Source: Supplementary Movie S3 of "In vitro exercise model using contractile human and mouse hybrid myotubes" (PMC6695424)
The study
The authors grow human skeletal muscle myoblasts (HSMM), mouse C2C12 myoblasts, or a 1:1 seeded mixture of the two, let them differentiate into myotubes for 7-8 days in low-serum medium, apply electric pulse stimulation, and compare how the cultures respond.

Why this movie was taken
It is one of three movies, one per culture type, used to assess movement during stimulation. By the order of the matching figure this should be the mixed HSMM + C2C12 culture, but the file carries no label, so C2C12 alone cannot be excluded. Pulses were 20 V per 25 mm, 4 ms long, at 1 Hz for 16 h; movies were usually taken in about the last 15 min. Single-panel, greyscale transmitted-light view with no fluorescent marker, 20X objective, CCD camera, acquired at 14.4 frames per second. No clock or scale bar is visible in the frames supplied; playback speed relative to real time is not stated.

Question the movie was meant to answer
Do the cells in this culture move during electrical stimulation, and if so where in the field, how much and with what timing?

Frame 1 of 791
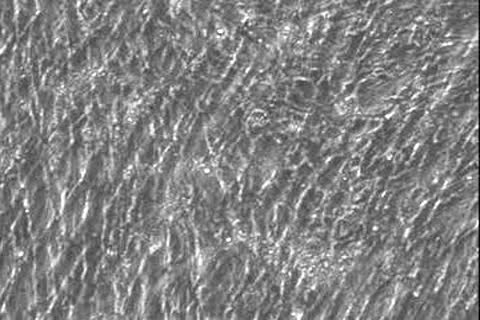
The culture is a confluent sheet of skeletal muscle cells after about a week in low-serum medium, when myoblasts leave the cell cycle, align and fuse into multinucleated myotubes. The cells here lie packed side by side along a shared axis that bends gradually across the field, and their long refractile borders fit elongated, aligned cells. Granular, rounded patches between them are probably unfused cells, debris or dying cells; without a marker, neither fusion nor human versus mouse origin can be read from this contrast.

In a mature myotube, each pulse should depolarise the membrane, voltage sensors in the T-tubules should open ryanodine receptors, and calcium released from the sarcoplasmic reticulum should let myosin pull on actin. Visible shortening also needs assembled sarcomeres and attachments that transmit force, so a cell can respond electrically or with calcium and still not move. A contracting myotube can also drag passive neighbours.

The 1 Hz pulsing, by now probably near the end of 16 h, asks which cells twitch, how far, and whether they follow each pulse. The sheet is still intact and attached, with no broad detachment, so it has largely tolerated the stimulation. One frame cannot show whether any cell is contracting or at rest.

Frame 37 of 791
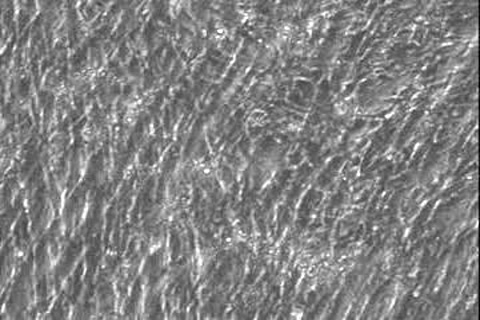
The muscle sheet contracts once in this interval. It rests until about frame 25, when two broad flanks of aligned cells jerk in opposite directions: the flank that includes the forked border slides one way, broadly along its cells' long axis, and the flank on the far side of the central rounded body slides the other way. The strip through that body barely moves. Opposed movement around a still strip cannot be a stage jolt, and fits myosin-driven shortening in myotubes that drag their attached neighbours.

The movement is small, about 0.3% of the field's width on average in each flank, or roughly half the thickness of a bright border, so it is easily taken for blurring. It rises within two frames, falls to about half or less within four, and is almost gone by frame 37. A fast rise with a slower return is the shape of a twitch: in myotubes, calcium release switches on the cross-bridges quickly, and force decays as the sarcoplasmic reticulum takes calcium back up.

The cells that shorten cannot be told from those that are pulled along. With only one event, its link to the pulses is still an inference.

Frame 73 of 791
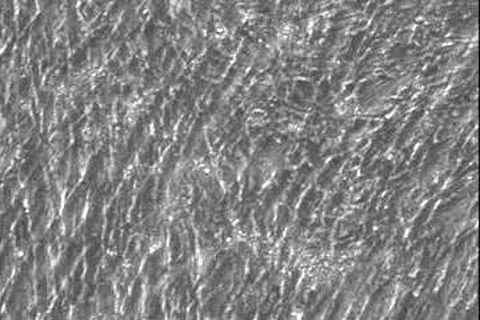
The muscle sheet twitches a second time, at frame 61, 36 frames after the first. The same two flanks slide in the same opposite directions, by about the same distance, while the strip through the central rounded body again stays nearly still. By frame 73 the cells are back where they started.

Such a faithful repeat means the same myotubes are pulling against the same attachments. It also argues against debris, cell crawling or detachment, which would not return to the starting position. The whole moving area starts within the same two-frame step, so there is no visible wave passing from cell to cell. That fits a field pulse depolarising many myotubes at once rather than excitation spreading through the sheet.

Detail softens across many cells as the twitch begins, because compression handles moving texture poorly; the softening is partly a by-product of the movement. Between the two twitches the cells are still, so tension has not carried over visibly from one to the next.

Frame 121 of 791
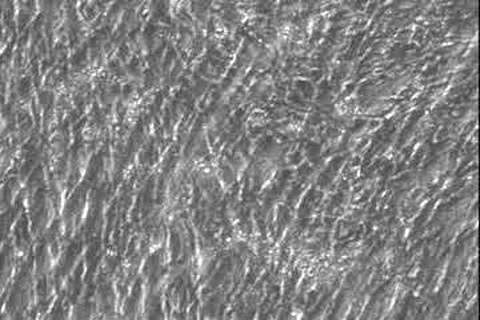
The muscle sheet twitches a third time, at frame 97, again 36 frames after the one before. The two flanks slide apart in opposite directions and relax. Two of the moving landmarks are the upper arm of the aligned cells near the bright ringed body and the steep cells around the granular cluster, while the central rounded body hardly shifts.

The constant spacing bears on the timing. At 14.4 frames per second, 36 frames last 2.5 s, but a twitch triggered by a 1 Hz pulse can recur only after a whole number of seconds. Either each pulse evokes one twitch and the frames are really about 36 per second, or the twitches are not driven by the stated pulses. One twitch per pulse is the simpler reading, though no pulse marker proves it.

On that reading, movement falls to half or less in about 0.1 s. The cells then sit still for most of each second, which leaves time for calcium to be cleared before the next pulse.

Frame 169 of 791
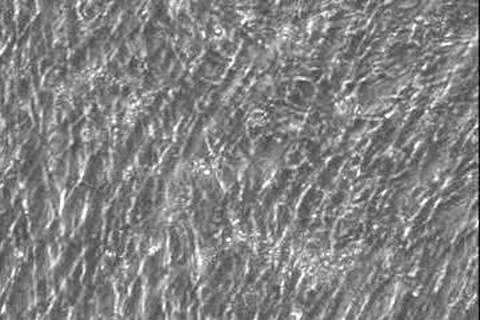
The muscle sheet twitches at frame 133, relaxes to rest, and begins its next twitch at frame 169, where this interval ends. At that last frame the flanks are at their greatest displacement, so the current image shows contracted cells rather than resting ones. The softer detail among the steep cells accompanies that movement.

The amplitude in each flank is the same as before within a few percent, about 0.3% of the field's width. Five contractions of nearly equal size, 36 frames apart, show no dropped beats and no sign of fatigue or building contracture. Equal spacing and size also suggest that every stimulus recruits the same set of myotubes.

The rounded body near the middle of the sheet lies in the nearly still strip, so the changes in its outline are not a contraction of its own. That strip may hold few contractile cells, be firmly attached, or be pulled equally from both sides; stillness alone cannot rank these.

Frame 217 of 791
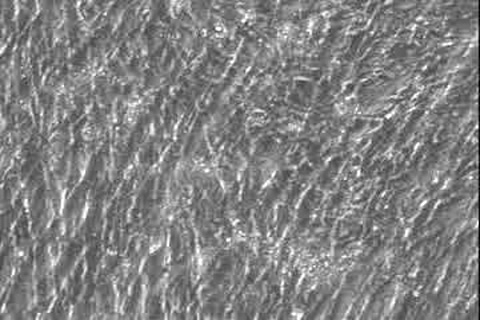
The muscle cells begin this interval already contracted, relax over the next several frames, and twitch again at frame 205, the sixth twitch. By the current frame they have returned to rest, twelve frames after that onset.

The forked border and the granular cluster beside it both move, in nearly the same direction, the cluster by about a third more than the fork. Because they travel together, the spacing between them changes little even though both are displaced against the still strip. A group carried as a block is what passive drag would produce, whereas a cell that shortens should bring its own two ends closer. This group may therefore be pulled by myotubes elsewhere in the flank, though its own cells could also contribute.

The outlines of the rounded bodies blur as the twitch starts because texture is moving around them. Their return to the same place afterwards shows that the attachments hold and that the sheet recoils elastically.

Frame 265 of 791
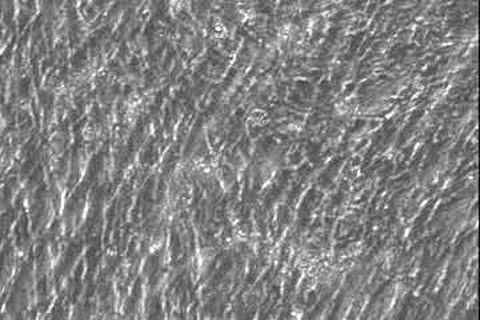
The muscle sheet twitches for the seventh time, at frame 241, and has relaxed by the end of the interval. Movement is widespread: roughly seven-tenths of the field is displaced clearly, with the largest shifts among the oblique cells near the bright ringed body and along the far flank. The central rounded body and the strip beside it stay almost where they are.

The boundary between moving and still cells runs along the cell axis, so neighbouring cells are mostly sheared past one another rather than pulled apart. Lateral contacts and the shared substrate probably pass some force sideways, which would explain why movement fades over several cell widths instead of stopping at one border.

Motion reaches some edges of the field, so part of the pull may come from myotubes outside the view. The return to rest before the next beat gives no sign of lasting contracture.

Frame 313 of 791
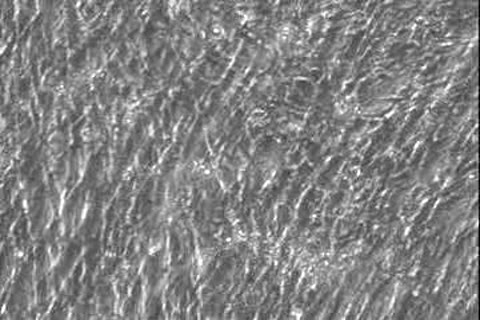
The muscle sheet twitches at frame 277, rests, and starts its ninth twitch at the last frame, 313. The softening of detail among the aligned cells early in the interval and again at its end marks the two contractions; the sharp, steady stretch between them is the resting phase.

At both twitches, the forked border, the granular cluster and the oblique cells slide in the same direction and the opposite flank slides against them. They do not all converge on one point in view, because most of each flank is carried as a sheet. This suggests that shortening is spread over several myotubes, or lies partly beyond the field, with passive cells dragged between.

The rest is long compared with the twitch: the movement is largely over within about twelve of the 36 frames. The myotubes therefore spend most of each cycle relaxed, which separates this response from a fused, tetanic contraction.

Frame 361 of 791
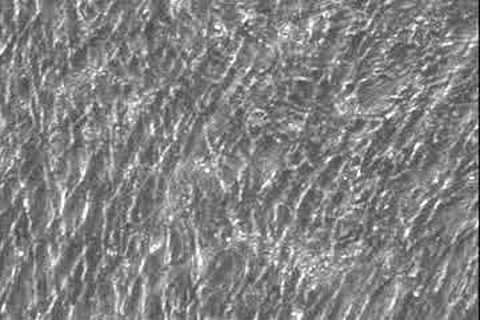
The muscle cells finish relaxing from the twitch seen at the start of this interval, then contract for the tenth time at frame 349. By the current frame they are back at rest. The two flanks again slide in opposite directions and the strip through the central rounded body stays nearly still.

In other work, hours of pulsing made C2C12 myotubes assemble sarcomeres and contract vigorously (cited in PMC3534077), and the same pulse settings made mouse and mouse-human hybrid myotubes contract while human myotubes alone barely moved (PMC8776910). Synchronous twitches after nearly 16 h of pulsing are what such training would yield, although no earlier time point is shown here, so this movie does not show when contractility appeared.

Force transmission must also be intact, since the sheet shifts and recoils without tearing. The contrast reveals neither sarcomeres nor species, so which myotubes do the work stays open.

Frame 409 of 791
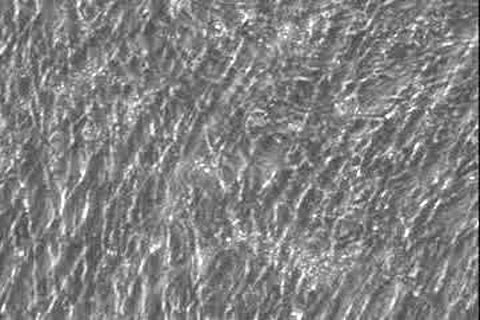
The muscle sheet twitches for the eleventh time, at frame 385, and has largely relaxed by the current frame. The ringed body near the forked border moves about twice as far as the border itself, and the granular cluster an intermediate distance, so the cells of this flank are carried along unequally. A small difference between neighbours would strain the contacts between them at each beat, yet all return to their places.

The flanks move as far as in earlier beats, so the contractile response has not faded. In muscle, fading would be expected if calcium stores, ATP supply or excitability were failing over this short series.

Below the central rounded body, a smooth patch looks darker and more textured during the interval. That area shifts very little with the beat, so this is probably compression rather than a contracting cell.

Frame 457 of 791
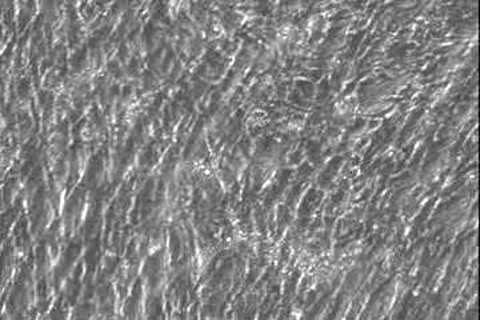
The muscle sheet twitches at frame 421, rests, and begins its thirteenth twitch at the current frame, 457. The detail softens at both moments because the cells are moving; the sharp stretch between is rest. The present image therefore catches the flanks displaced, with the forked border and the oblique cells shifted along together.

The interval is again 36 frames. A rhythm this exact, shared by both flanks, fits an external pacemaker better than spontaneous activity, which in cultured myotubes tends to be irregular and to differ between cells. The simplest external pacemaker is the pulse train, at one twitch per pulse.

The small spot below the central rounded body is no longer distinct. It lies in the nearly still strip and tells us little about contraction.

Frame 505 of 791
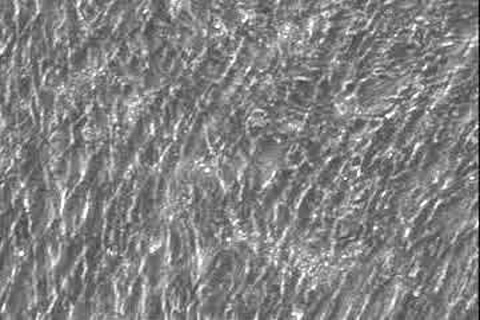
The muscle cells begin this interval at the height of a twitch, relax, and contract again at frame 493, the fourteenth time. By the current frame the flanks have returned to rest. The borders soften together as the twitch starts and are sharp again once the cells are still.

The two flanks start in the same step but do not relax at the same pace. Four frames after onset, the flank with the forked border still holds about half of its displacement, the opposite flank about a third. Slower calcium removal or slower cross-bridge detachment in that flank's myotubes could cause this; so could passive cells that recoil more sluggishly. Movement alone cannot separate active from passive relaxation.

The smooth patch below the central rounded body gains texture and loses it again without a matching shift, so compression remains likely for that detail.

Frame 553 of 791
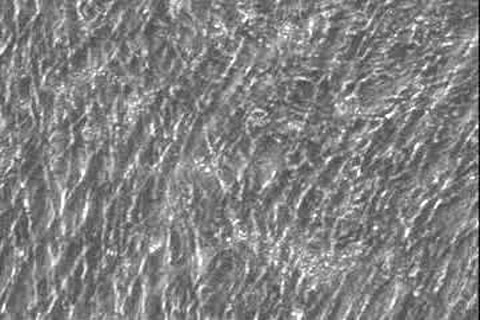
The muscle sheet twitches for the fifteenth time, at frame 529, and is back at rest by the current frame. Both flanks again move in opposite directions, and the forked border, ringed body and granular cluster are carried together before recoiling.

Comparison with the paper's other two movies supports a muscle response. One of those cultures shows no rhythmic movement at all, and the other twitches on the same 36-frame beat, but in smaller patches. A beat shared between separate movies, yet missing from a third, is not a by-product of recording. It fits a common pulse rate, with cultures that differ in how many contractile myotubes they hold.

Here the response is widespread. That could reflect more mature myotubes, stronger mechanical coupling between them, or a field that happens to be well placed. Which culture each movie shows is not labelled in the images.

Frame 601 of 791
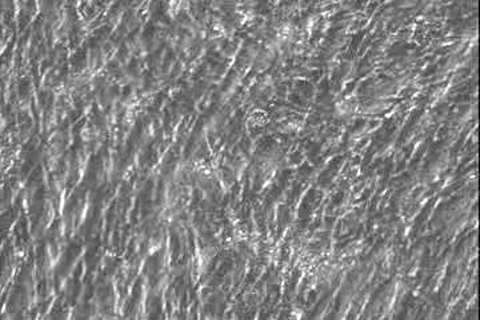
The muscle sheet twitches at frame 565, rests, and begins its seventeenth twitch at the current frame, 601. The bright borders of the steeply aligned cells soften as they move and sharpen while they are still, so the flicker in these cells follows the beat.

At the current frame, these cells are displaced while the central rounded body has a crisp ring. That contrast reflects the mechanics: the body lies in the nearly still strip, whereas the steep cells lie in a flank that slides at each beat. The strip acts as a hinge line between flanks pulled in opposite directions.

The cells near the hinge are sheared at every beat. They are probably held by firm attachment to the dish or contain few contractile myotubes, though balanced pulls from both sides could also keep them in place. The twitch is no smaller than at the start, so this loading has not loosened the sheet visibly.

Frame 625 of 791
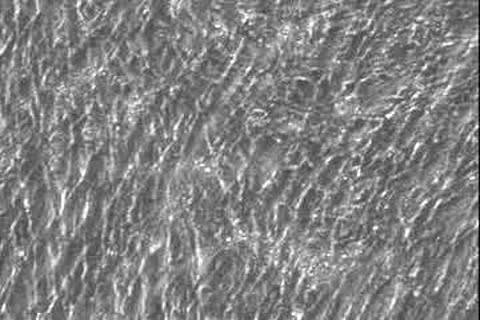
The muscle sheet relaxes through this whole interval, from the peak of a twitch to full rest, and no new contraction starts. The flank with the forked border has lost about half its displacement within four frames and three-quarters within six to eight; the opposite flank returns faster. Fast early recoil followed by a slower tail is expected when active force drops and stretched attachments and neighbours pull the cells back.

The last small part of the movement disappears in a step near frame 621 together with the regained fine grain. Compression probably held the image slightly displaced until then, so the true end of relaxation came earlier.

After that step the forked border, oblique borders and granular clusters rest where they lay before the twitch. The recoil is complete on this scale, so one beat leaves no measurable shortening behind.

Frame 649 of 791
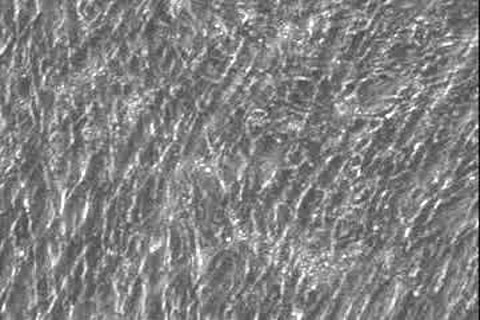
The muscle sheet twitches for the eighteenth time, at frame 637, and is at rest again by frame 649. The steeply aligned cells and the granular clusters slide along with their flank and come back, while the far flank slides the opposite way.

The long borders look unchanged when only the first and last frames of the interval are compared, because both are resting frames; the displacement lies between them. Neighbours keep nearly the same spacing while they move, so most of these cells are translated rather than visibly shortened. Strong shortening in single cells is therefore not demonstrated here, even though the sheet plainly contracts.

A small knot that appears on one oblique border during the softening is gone afterwards. Its border is moving at that moment, so the knot is probably a by-product of the movement and compression rather than a local swelling.

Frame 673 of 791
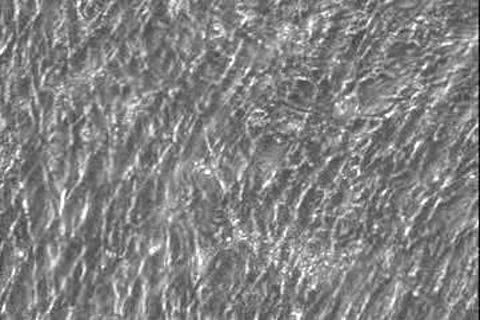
The muscle sheet rests for nearly the whole interval and then begins its nineteenth twitch at the current frame, 673. Until then the forked border and oblique borders are motionless; in one step they and most of the cells around them shift together, and the opposite flank shifts the other way.

The shift is essentially complete at the first frame that shows it. Tension in these cells therefore rises within two frames, which is less than about 0.06 s if each pulse evokes one twitch. Excitation, calcium release and cross-bridge attachment must all happen within that time, which fits a single twitch and is much too fast for cell crawling or slow contracture.

The curved outlines beside the central rounded body become clearer in the same step. They lie close to the still strip, so they do not show a separate contraction.

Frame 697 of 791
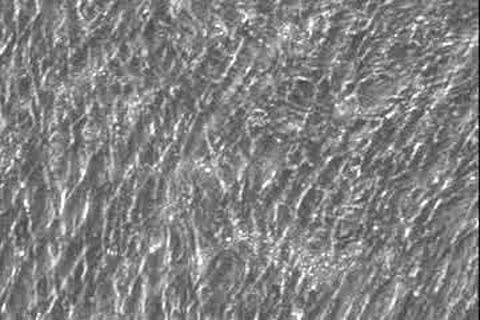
The muscle sheet spends this interval relaxing from the twitch that began at frame 673, and no new contraction starts. Most of the recoil takes place within about six frames; the gradual return of fine detail afterwards comes from compression and is slower than the cells themselves.

The forked border, the oblique borders and the granular cluster move back together, in the reverse of the direction in which they were pulled. Recoil along the same path suggests stretched adhesions and neighbouring cells act as springs that restore the sheet once myosin lets go of actin. No cell overshoots its resting place, so the recoil is well damped, as expected for cells attached to a dish and to each other.

A faint oblique streak appears late beside the granular cluster, across the local cell axis. It arises while the cells are still, so it is not a contracting myotube.

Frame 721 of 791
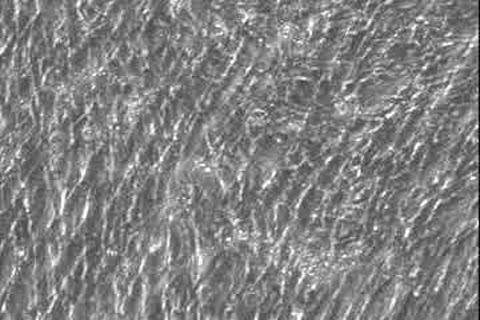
The muscle sheet twitches for the twentieth time, at frame 709, and is back at rest by frame 721. Many cells soften together in one step because whole flanks start moving in that step; their detail returns after they have recoiled.

The flanks move as far as at the start of the movie, if anything about a tenth farther, though changing image quality could account for such a small rise. Across twenty beats there is thus no visible loss of response. Cells that had run down their calcium stores or lost excitability should twitch less or skip beats, and neither is seen.

The faint streak beside the granular cluster fades with the movement and only partly returns, which suggests it came from compression. An oval outline beside the lower granular patch also fades, but no lasting displacement goes with it.

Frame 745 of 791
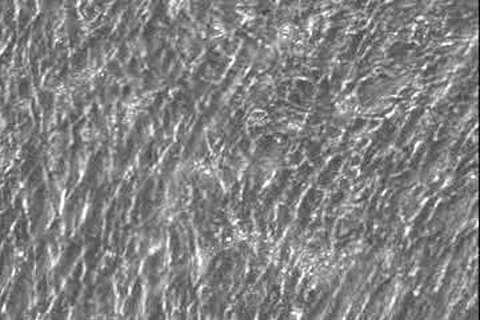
The muscle sheet is at rest until the current frame, 745, when the twenty-first twitch begins. The aligned cells between the granular patches and the forked border are unchanged until then, and in one step they lose fine grain and slide with their flank, while the opposite flank slides the other way.

The still stretch is the quiet part of each cycle, and the step comes 36 frames after the last. If each pulse evokes one twitch, the stretch contains no pulse, so its stillness does not count against excitation.

The central rounded body looks crisper as the neighbouring cells move. It sits in the strip that hardly shifts, and the repeat of this pattern at every beat shows that the same part of the sheet is always the still one.

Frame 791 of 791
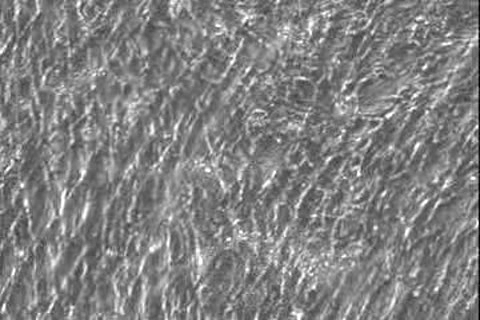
The muscle sheet recoils from the twitch that opened this interval, rests, and contracts a last time at frame 781. It is still relaxing when the movie ends: ten frames after onset, the last trace of displacement remains in both flanks.

The movie holds 22 twitches, 36 frames apart, with the same map each time. The flank with the forked border and the flank beyond the central rounded body move in opposite directions by about 0.3% of the field's width on average and up to nearly 0.6%, and the strip between them barely moves. The cells return to rest after each, with no contracture, detachment or fading. At one twitch per 1 Hz pulse, the movie would last about 22 s.

These cells are therefore excitable, and at least some have working contractile machinery and attachments that transmit force. Sarcomeric α-actinin staining and calcium imaging could identify the myotubes that pull. One unlabelled field cannot show whether human, mouse or hybrid myotubes do the work.

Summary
The culture is a confluent sheet of differentiated muscle cells that contracts rhythmically. From frame 1 to 791 it twitches 22 times, first at frame 25 and then every 36 frames without a miss. At each beat, the flank of aligned cells that includes the forked border slides one way and the flank on the other side of the central rounded body slides the opposite way, broadly along their cell axes. The strip between them hardly moves. Displacement rises within two frames, falls to half or less within four, and the cells are at rest for most of each cycle. In myotubes, a pulse depolarises the membrane, calcium leaves the sarcoplasmic reticulum and sarcomeres shorten; here only the mechanical outcome is seen. Detail softens across many cells at each beat because compression copes poorly with moving texture, so the softening accompanies the twitch.

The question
Yes, cells in this culture move. Roughly seven-tenths of the field is clearly displaced at each twitch, by about 0.3% of the field's width on average in each flank and at most nearly 0.6%, around half the thickness of a bright border or a little more. The map is almost identical at all 22 beats. Opposed flanks with a still strip between them rule out stage shake. There is no fatigue, contracture or detachment; amplitude is steady or rises by about a tenth, which image quality could explain.

At 14.4 frames per second the interval would be 2.5 s, which is not a whole number of 1 Hz pulses. The simplest reading is one twitch per pulse at about 36 frames per second, making the movie about 22 s long. No pulse marker confirms this. Measured the same way, one of the paper's other movies twitches on the same 36-frame beat in smaller patches and the other shows no rhythmic movement. In related work with the same pulse settings, human myotubes alone barely contracted whereas mouse and mouse-human hybrid myotubes contracted vigorously (PMC8776910). This fits a mixed or mouse culture here, but the images do not identify it.

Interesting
First, the flanks move largely as blocks, with little resolvable shortening of single cells. A few contracting myotubes, some perhaps outside the field, could be dragging passive neighbours. I am confident of the movement, less so of its source. Calcium imaging with displacement mapping, followed by sarcomeric α-actinin and species-specific nuclear staining, would show which cells pull.

Second, the flank with the forked border relaxes more slowly: four frames after onset it keeps about half its displacement, the other about a third. Slower calcium removal or more sluggish passive recoil could explain it. Calcium transients recorded with the movement, and a myosin inhibitor, would help separate them.

Third, the strip through the central rounded body stays still at every beat. Firm adhesion, few contractile cells or balanced pulls could each cause this; traction-force mapping would distinguish them. Separately, a small refractile body in the far flank jerks with each beat and also slowly dims and shifts, mainly from about frame 120 to 650. It may be loose debris, a dying cell or a cell leaving focus, which focal stacks with a viability dye would test.

